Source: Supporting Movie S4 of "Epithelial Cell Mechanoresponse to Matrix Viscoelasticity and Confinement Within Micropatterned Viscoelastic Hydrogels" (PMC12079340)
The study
The authors make polyacrylamide hydrogels whose stiffness and stress relaxation can be set independently, coat them with fibronectin, and test how single MCF-10A cells (a human breast epithelial line) spread, adhere and migrate on them, with or without confinement to narrow lines.

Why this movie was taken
It is one of four matching movies, one per gel type (soft or stiff, elastic or viscoelastic), of cells on unpatterned gels. This one is the soft viscoelastic gel (Young's modulus about 0.3 kPa); no label in the frames names the gel, so this rests on the movie number. Cells were plated sparsely at least 24 h earlier and treated with mitomycin C for 1 h, then washed, to stop division. Single panel, transmitted light (DIC, grey), no fluorescent marker. One frame every 3 min for 15 h; clock in hh:mm. Scale bar 100 µm.

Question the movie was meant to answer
How do individual cells move and change shape on this gel over 15 h, how far do they travel, and do they keep their direction?

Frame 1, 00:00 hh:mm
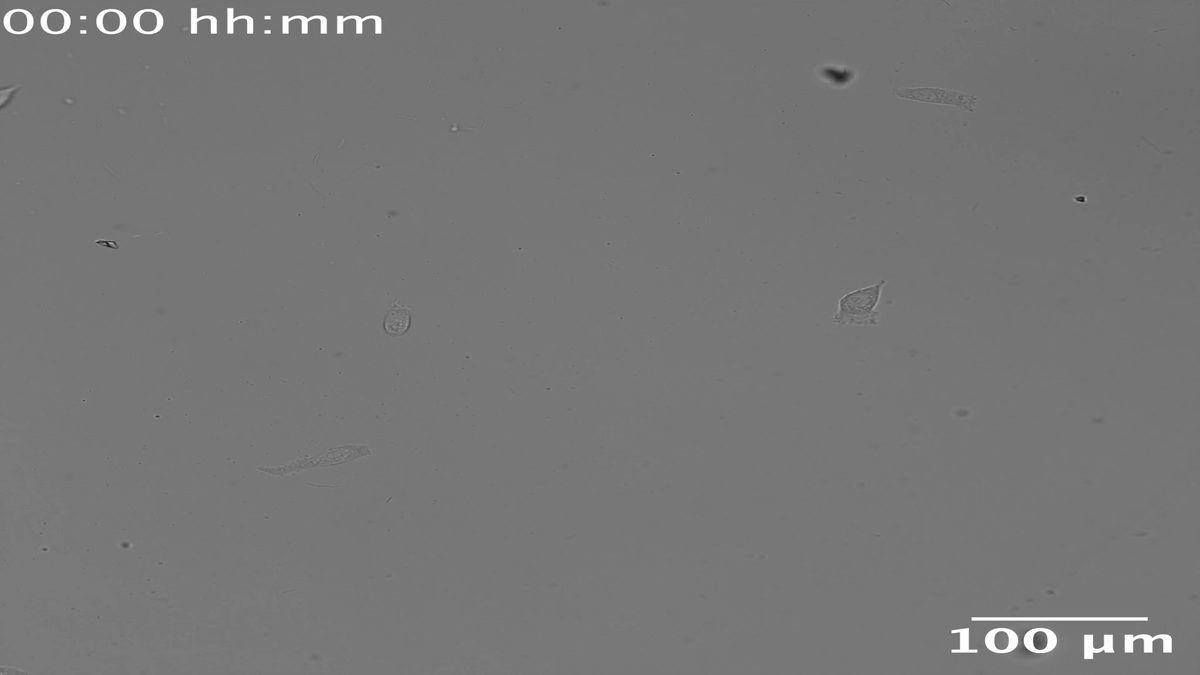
Isolated MCF-10A breast epithelial cells are gripping a very soft, fibronectin-coated gel, and most are already spread and polarised. To crawl, such a cell pushes out a lamellipodium by Arp2/3-driven actin assembly, links that actin to fibronectin through integrins and talin, and uses myosin II to pull its body forward and peel off its rear. Traction depends on what the gel gives back. In the motor-clutch view, a soft elastic gel loads adhesions weakly and tends to keep cells round, whereas a gel that relaxes under load dissipates the pull, which can either help or hinder adhesion growth. The movie tests how far, and how steadily, lone cells travel in that setting. Mitomycin C should limit division, and the sparse plating removes most neighbour contacts.

At time zero, one cell has a broad, ruffled margin opposite a drawn-out tip, probably its leading edge and its tail. Two others are spindle-shaped, roughly 50 to 70 µm long; the one nearer it has a frayed, protrusive end. A fourth is more compact, its oval body about 16 by 28 µm, but it too has a frayed protrusion at one end, so it is probably polarised as well. (The picture is stretched sideways about 1.8-fold, so sizes here are corrected for that.) Shape suggests polarity, but a single frame cannot show that any cell is moving.

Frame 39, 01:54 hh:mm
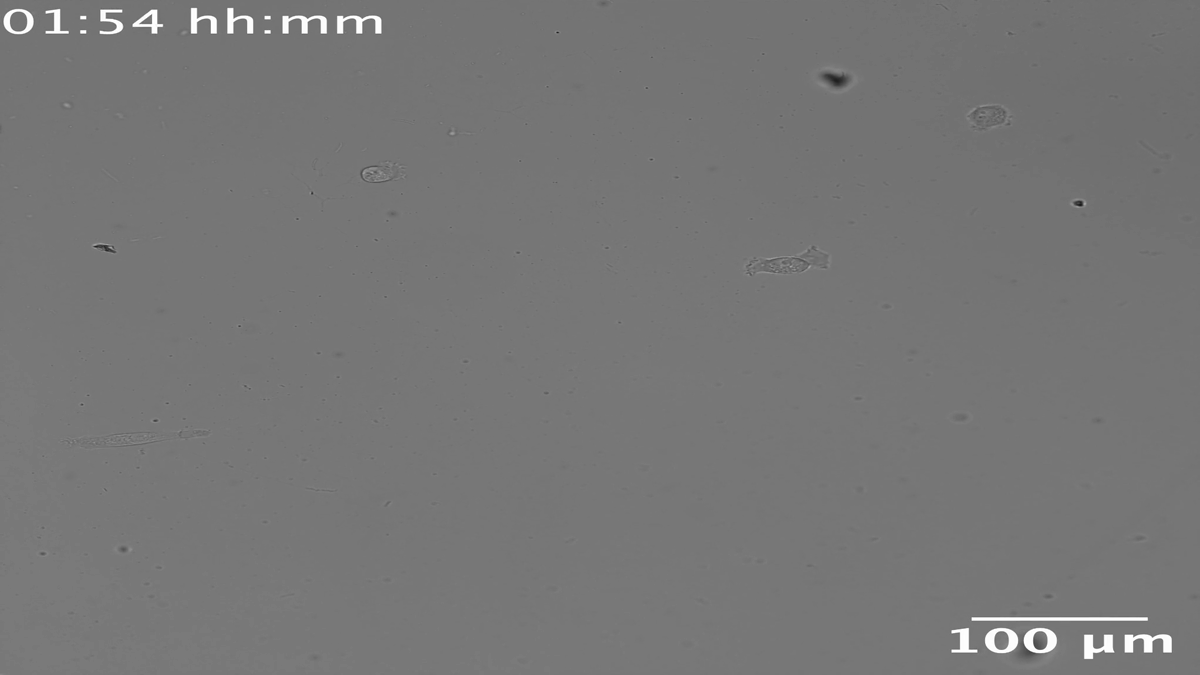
All four cells are crawling by cycles of stretching, tail release and re-spreading, but their persistence differs. The spindle nearest the ruffled cell collapses toward its frayed end within 18 minutes, as if its rear adhesions let go, confirming that end as the front. It then flattens but nearly stalls, so retraction gave it most of its roughly 35 µm step. The ruffled cell loses its tail and rounds toward its ruffles within 9 minutes, then turns and crawls about 50 µm roughly at right angles to its first axis. It flattens again by 01:15, then backs up about 25 µm as a new protrusion opens at its former rear, and is now stretched between two opposing ends, probably competing for Rac activity and traction.

The other spindle shortens, then re-elongates to about 85 µm while travelling roughly 105 µm. The compact cell goes farthest, about 155 µm on a steady overall course (near 80 µm/h) behind the frayed protrusion it already had at the start, so a small contact area does not mean immobility. Perhaps small, short-lived adhesions release easily on this gel; that is a guess, since adhesions are unlabelled.

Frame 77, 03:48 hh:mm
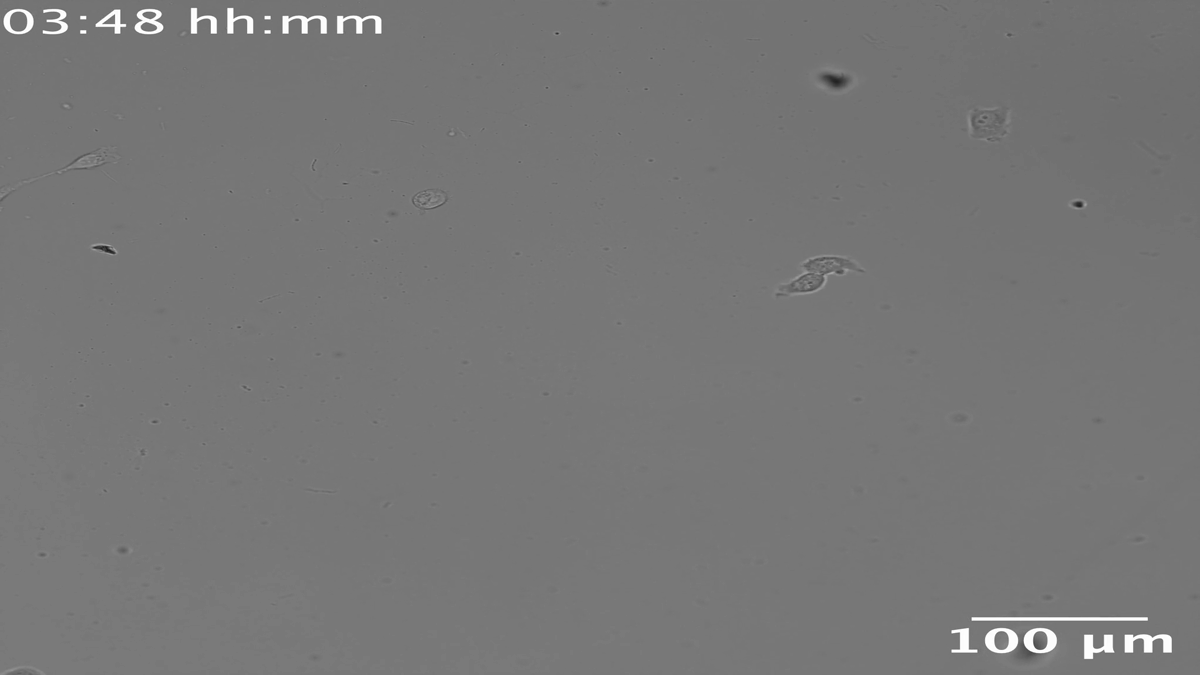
The formerly ruffled cell has divided, so mitomycin C did not block every cell; this one had probably already copied its DNA when treated. It stretched to about 75 µm, then rounded by 02:33, settling the contest between its two ends. Mitotic rounding usually combines loss of focal adhesions with a stiffening actomyosin cortex. A thin tail outlasted the rounding, then shrank between 02:51 and 03:03 into a dark bead that stays against the cell. The cleavage furrow cuts in at 03:15, and by 03:21 two round daughters sit side by side, roughly across the mother's earlier long axis. The spindle or the daughters may have rotated; chromosomes are not visible. By 03:48 both have respread with tips pointing apart, still touching.

The compact cell advances about 60 µm, then backs up about 30 µm, so its earlier steady course did not last. The stalled cell extends several corners, even stretching to about 50 µm at right angles to its first axis, with almost no net movement, probably lacking one dominant front. The long spindle leaves the field, and a different cell enters, broad front first. It drags a strand that widens again at the field's border, so the strand probably leads to another cell outside the view rather than being a simple tail.

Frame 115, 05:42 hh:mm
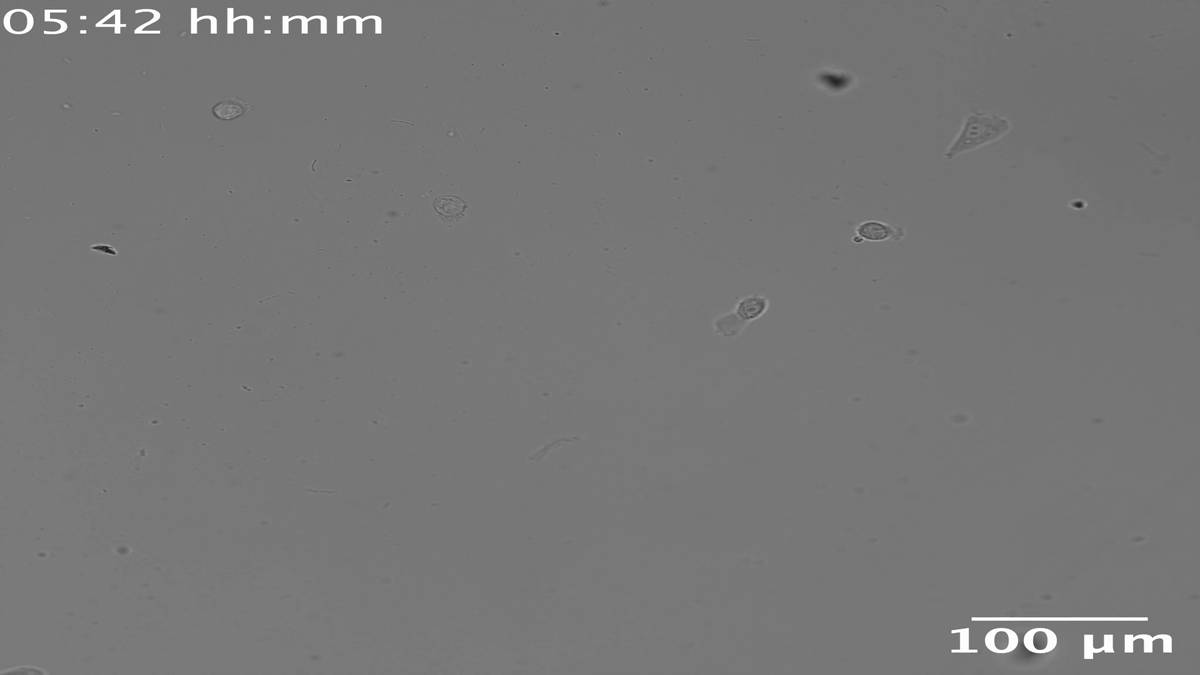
The two daughters now separate, pulling against each other until the thin strand joining them gives way. From 04:06 a narrow neck links them, and after a brief approach at 04:27 each crawls outward, drawing it into a roughly 35 µm strand by 05:24. It is intact at 05:27 and gone at 05:30, a little over two hours after the furrow cut in, leaving a stub on the lower daughter that shortens within minutes. By 05:42 each body is compact behind a protrusion facing away from its sister, as if released tension let the rear snap forward. The strand is probably the cytokinetic bridge, though a lingering adhesive tether would look similar. What the pulling did to its cutting is open: in HeLa cells tension on the bridge delays abscission (PMC9730121), while in human fibroblasts held back from dividing fully, force can break it (PMC5823655). Either way, even this very soft gel supports enough traction to stretch both cells.

The newcomer's strand also breaks, by 03:57. Its far piece recoils out of the field, away from the cell, as expected if it was anchored to an unseen neighbour. The newcomer rounds at once, then travels about 80 µm overall while staying round, strengthening the case that compact cells can migrate here. The original compact cell drifts only about 12 µm. The stalled cell keeps switching axes, ending with a broad margin and tapered tail but little net movement, so polarity alone has not produced travel.

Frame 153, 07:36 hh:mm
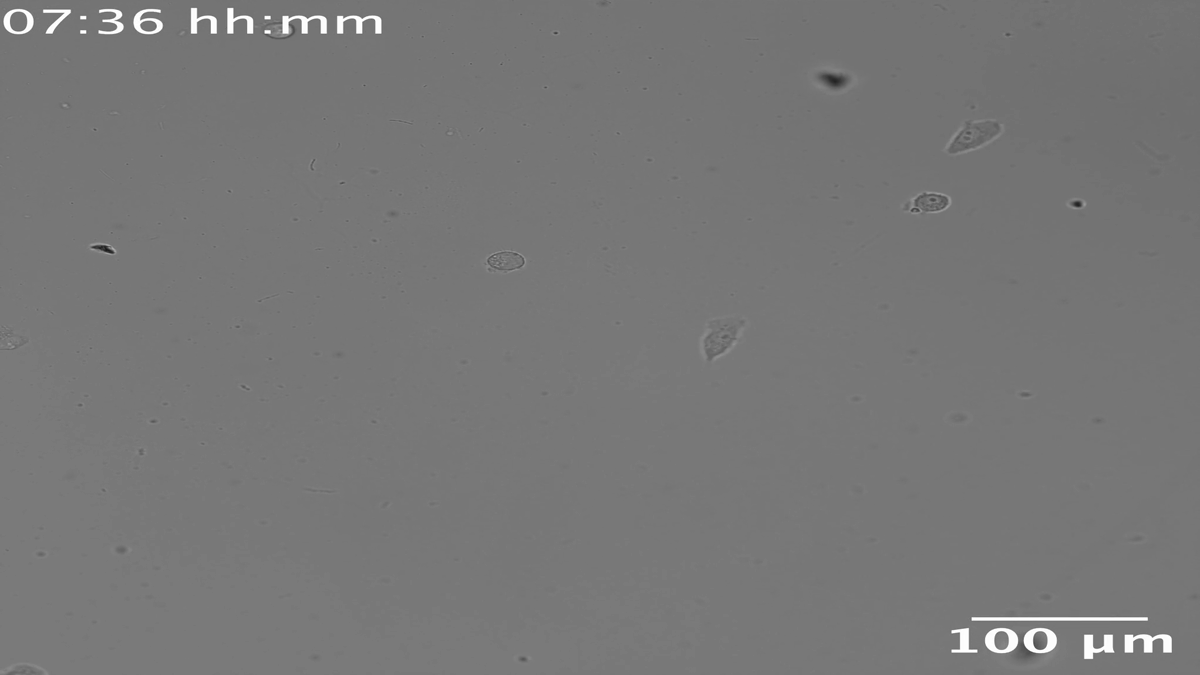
The sisters now crawl independently and repeatedly change direction, so the polarity they had on separating did not commit them to long outward runs. The lower sister draws its body into its protrusion, rounds, and reaches about 65 µm from its starting point by 06:51. It then respreads, and by 07:36 its broad margin is on the side facing its sister, having moved back about 35 µm. Its old front has probably lost Rac-driven actin assembly to a new one. The other sister advances about 45 µm by 06:21, backs up about 35 µm, then approaches the stalled cell to within roughly 10 µm before withdrawing slightly. No contact is clear, so contact inhibition is only a possibility.

One round cell curves along roughly 130 µm for a net 85 µm. The other drifts out about 30 µm by 06:12 and comes part-way back, then from about 06:39 travels about 45 µm on a new course, showing that slow, wavering spells are reversible. The stalled cell alternates between spindle and wedge shapes almost in place. Better spreading thus does not bring more travel here, perhaps because its opposing adhesions balance.

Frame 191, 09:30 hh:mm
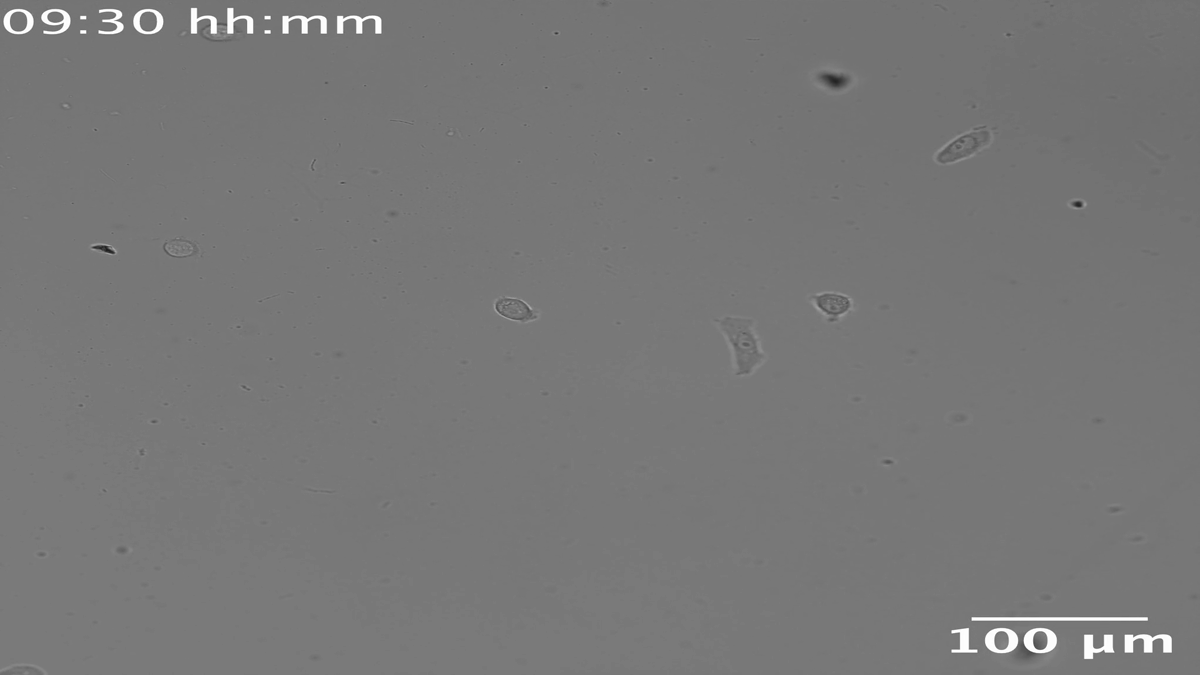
Most compact cells travel while the better-spread cells reshape almost in place, but one round cell now breaks that pattern. A compact cell entering from the field's edge makes a steady run, about 135 µm net along a 150 µm path, so persistence is possible on this gel without an elongated body. The central compact cell curves along about 75 µm for a net 50 µm. By contrast, the round cell that had migrated toward the field's border has nearly stopped there since about 08:12, so staying round does not guarantee motion.

The sisters now differ sharply. The upper one stretches to about 45 µm by 08:15, drags a tail by 08:33, and is round again by 08:51. It then advances faster, near 1.5 µm/min, probably because rear adhesions that had resisted myosin II pulling have let go. It ends about 115 µm away, roughly 25 µm short of its sister, without contact. That lower sister swings its long axis repeatedly and wanders out and back by up to about 40 µm, but moves only about 13 µm net, probably as rival protrusions take turns. Since the two share one mother, adhesion or polarity state is a likelier cause than genetic difference. The stalled spindle shifts only about 10 µm.

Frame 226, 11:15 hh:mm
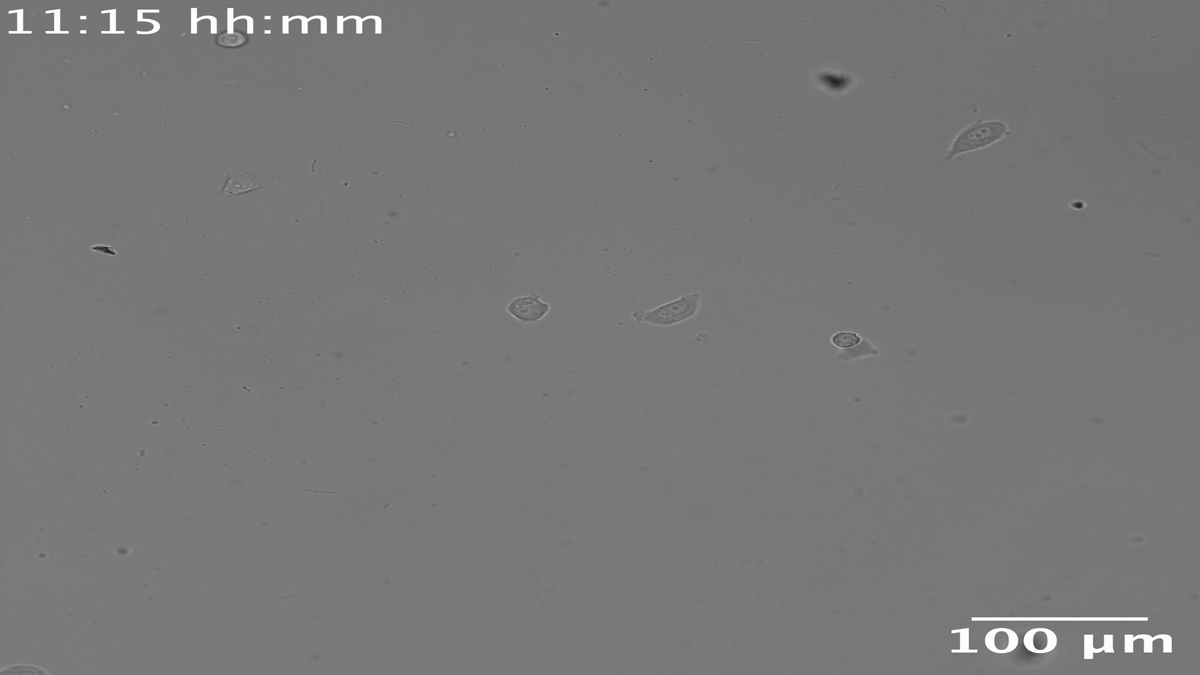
The two sisters meet again, touch briefly, then crawl apart, the first clear candidate here for contact inhibition of locomotion. A thin process joins them at 10:06, and by 10:24 both are stretched and touching at the lower sister's tip. By 10:27 they have separated, so no lasting junction formed. The lower sister keeps a long tail toward the contact, then shortens away from it; by 11:15 it has retreated about 40 µm. The upper sister withdraws about 45 µm, its rounded body behind a thin lamella on the side away from its sister. In migratory neural crest cells that show this response, active Rac1 is high at the free edge and low at the contact, and E-cadherin suppresses it (PMC4552721), so repulsion would not be the obvious outcome for epithelial cells. Cells here also reverse without contact, so one encounter is not proof.

This run by the better-spread lower sister, while the central compact cell drifts only about 8 µm, weakens the earlier link between compact shape and travel. Another compact cell flattens as it turns sharply, covering about 70 µm net; the stalled spindle shifts about 12 µm.

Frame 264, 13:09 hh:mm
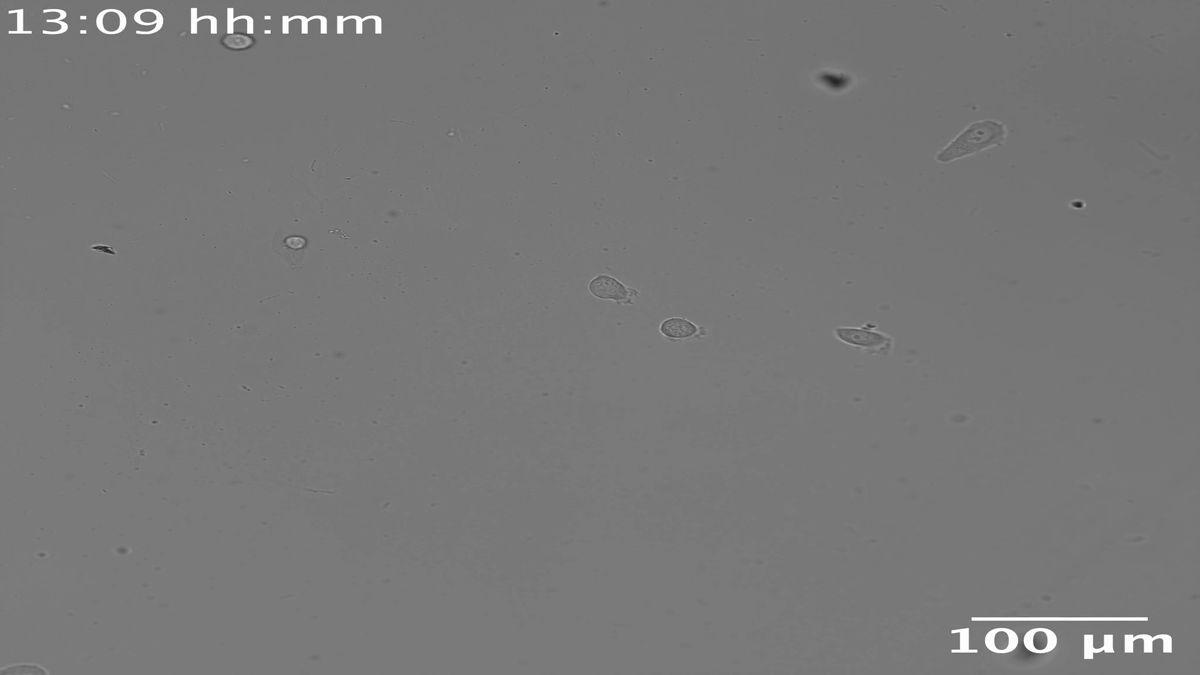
The lower sister reverses after a second encounter, while its partner keeps going, so contact here does not simply repel both cells. It first stretches to about 60 µm, then pulls in its far end by 11:54, carrying it toward the central compact cell. They touch by 12:06, lie closely apposed, and stay linked by a thinning process until 12:36, parting by 12:39. The sister then retreats about 35 µm, its ruffles on the far side, as contact inhibition of locomotion would predict. Yet the central cell follows in roughly the same direction for about 30 µm, perhaps because its front met the partner only glancingly or its existing polarity prevailed. No stable junction forms.

The upper sister's rounded body sinks into a spindle about 80 µm long by 12:30. Its end nearest the other pair then draws in, leaving about 40 µm of length and little net travel, so stretching was again reversible. The flattened cell runs about 60 µm, rounds by 12:30 and moves some 35 µm partly back, still mobile, with no sign of division. The stalled spindle remains in place.

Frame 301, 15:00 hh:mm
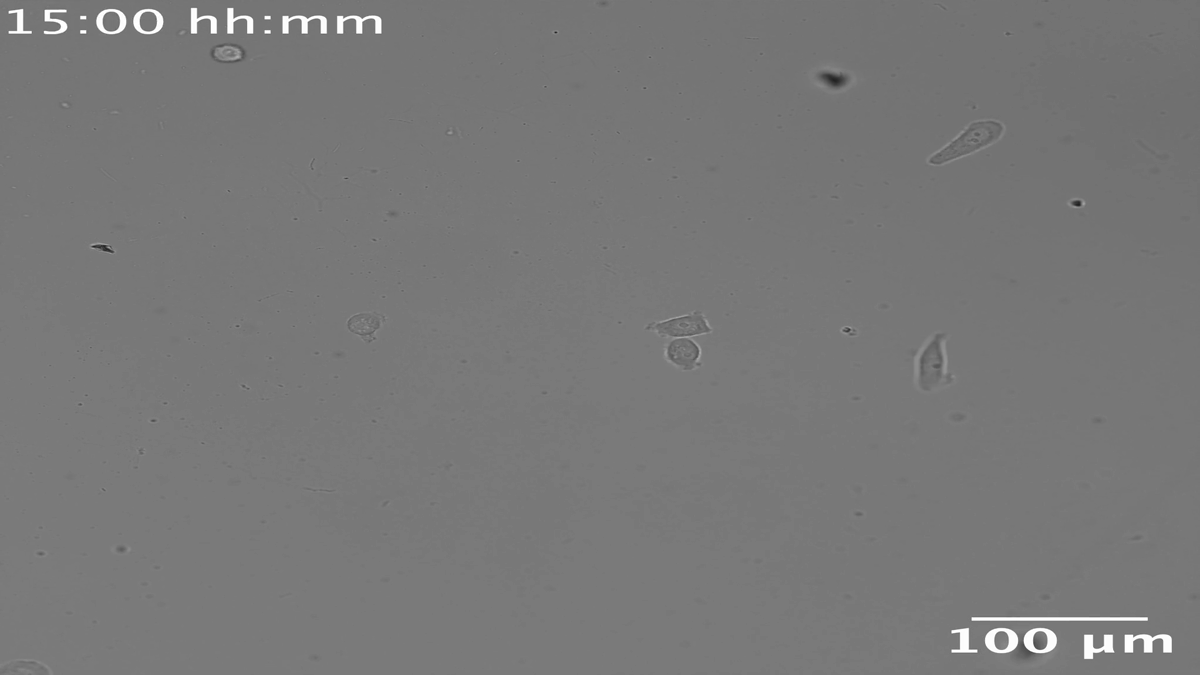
The cells end the movie as they began: they move in bursts separated by turns and pauses, so even this very soft gel gives enough grip for crawling but holds few to one course. The flattened cell that had rounded at 12:30 respreads without dividing, then turns to cover about 95 µm net, so its rounding was probably adhesion loss rather than mitosis.

The upper sister is still tethered at 13:27 by a thin rear process to a dark particle it has carried since soon after its birth, probably the remnant of the mother's collapsed tail. It has let go by 13:30 and rounded by 13:36, and the particle sits a few µm back, perhaps as tension was released. The sister runs about 60 µm by 14:06, then turns back and re-elongates across its former path.

The central compact cell travels about 50 µm to the lower sister, which has nearly halted since 13:42. Its lamella meets her at 14:33, they lie flank to flank by 14:42, and they still touch at 15:00, without repulsion so far. E-cadherin may be engaging, but the movie ends too soon to show a lasting junction. The stalled spindle only lengthens its tail slightly, and the round cell at the field's border has hardly moved for hours.

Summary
Lone MCF-10A cells crawl on this fibronectin-coated gel by stretching, letting go at one end and respreading. In other cells, Arp2/3-built actin drives the front, integrins grip and myosin II retracts the rear; none is labelled here. By 01:54 one spindle has collapsed toward its front and stalled, while a compact cell has run about 155 µm. The spindle reshapes for the rest of the movie, ending about 45 µm from its start. The ruffled cell rounds by 02:33 and cleaves at 03:15. Its daughters pull apart, and the strand between them breaks between 05:27 and 05:30; whether traction sped or delayed the cut is open. They reverse repeatedly, meet at 10:06 and separate by 10:27, and end roughly 100–120 µm from where they stood at 03:48. A cell entering at the field's edge by 07:36 ends about 200 µm away after a looping path more than twice that long. The lower sister parts from the central compact cell by 12:39, but the two lie side by side from 14:42. Adhesion turnover and shifting polarity probably explain these bursts, pauses and turns.

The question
Partly answered. Most cells move in bursts with pauses, turns and reversals, and directional runs are usually temporary. Net travel, corrected for the sideways-stretched picture, varies widely: about 45 µm in 15 h for the stalled spindle, most of it in the first hour; roughly 100–120 µm for the sisters after 03:48; and about 200 µm for the edge-entering cell between 07:36 and 15:00. Two compact cells run almost straight, about 155 µm by 01:54 and 135 µm between 07:36 and 09:30, so persistence is possible; both later turn. Shapes switch between round, spindle and broad, and do not predict travel reliably: one round cell near the field's border barely moves after about 08:12. Few cells, field exits, division and contacts limit any average. In the matching stiff viscoelastic movie the five cells end within about 10 µm of their starts, but with one movie per gel this cannot be pinned on softness or viscoelasticity.

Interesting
One cell rounds at 02:33 and cleaves at 03:15 despite mitomycin C. The division is certain; that the cell had already copied its DNA is only probable, and incomplete drug action is possible. A live cell-cycle reporter, with EdU labelling before treatment, would separate these.

Contacts end differently: both sisters withdraw after 10:24, one partner reverses after the 12:06–12:36 contact while the other follows, and two cells stay together from 14:42. Contact angle or existing polarity might decide between repulsion and adhesion. The outcomes are clear, the cause is not. Image E-cadherin and Rac/RhoA activity through many collisions, then block E-cadherin.

The stalled spindle stays well spread yet barely travels, while some compact cells go far and another sits still. Balanced opposing adhesions may hold the spindle, or the gel or fibronectin may differ locally. The contrast is clear in this small sample; the mechanism is a guess. Combine traction microscopy and paxillin imaging with local stiffness and fibronectin maps.

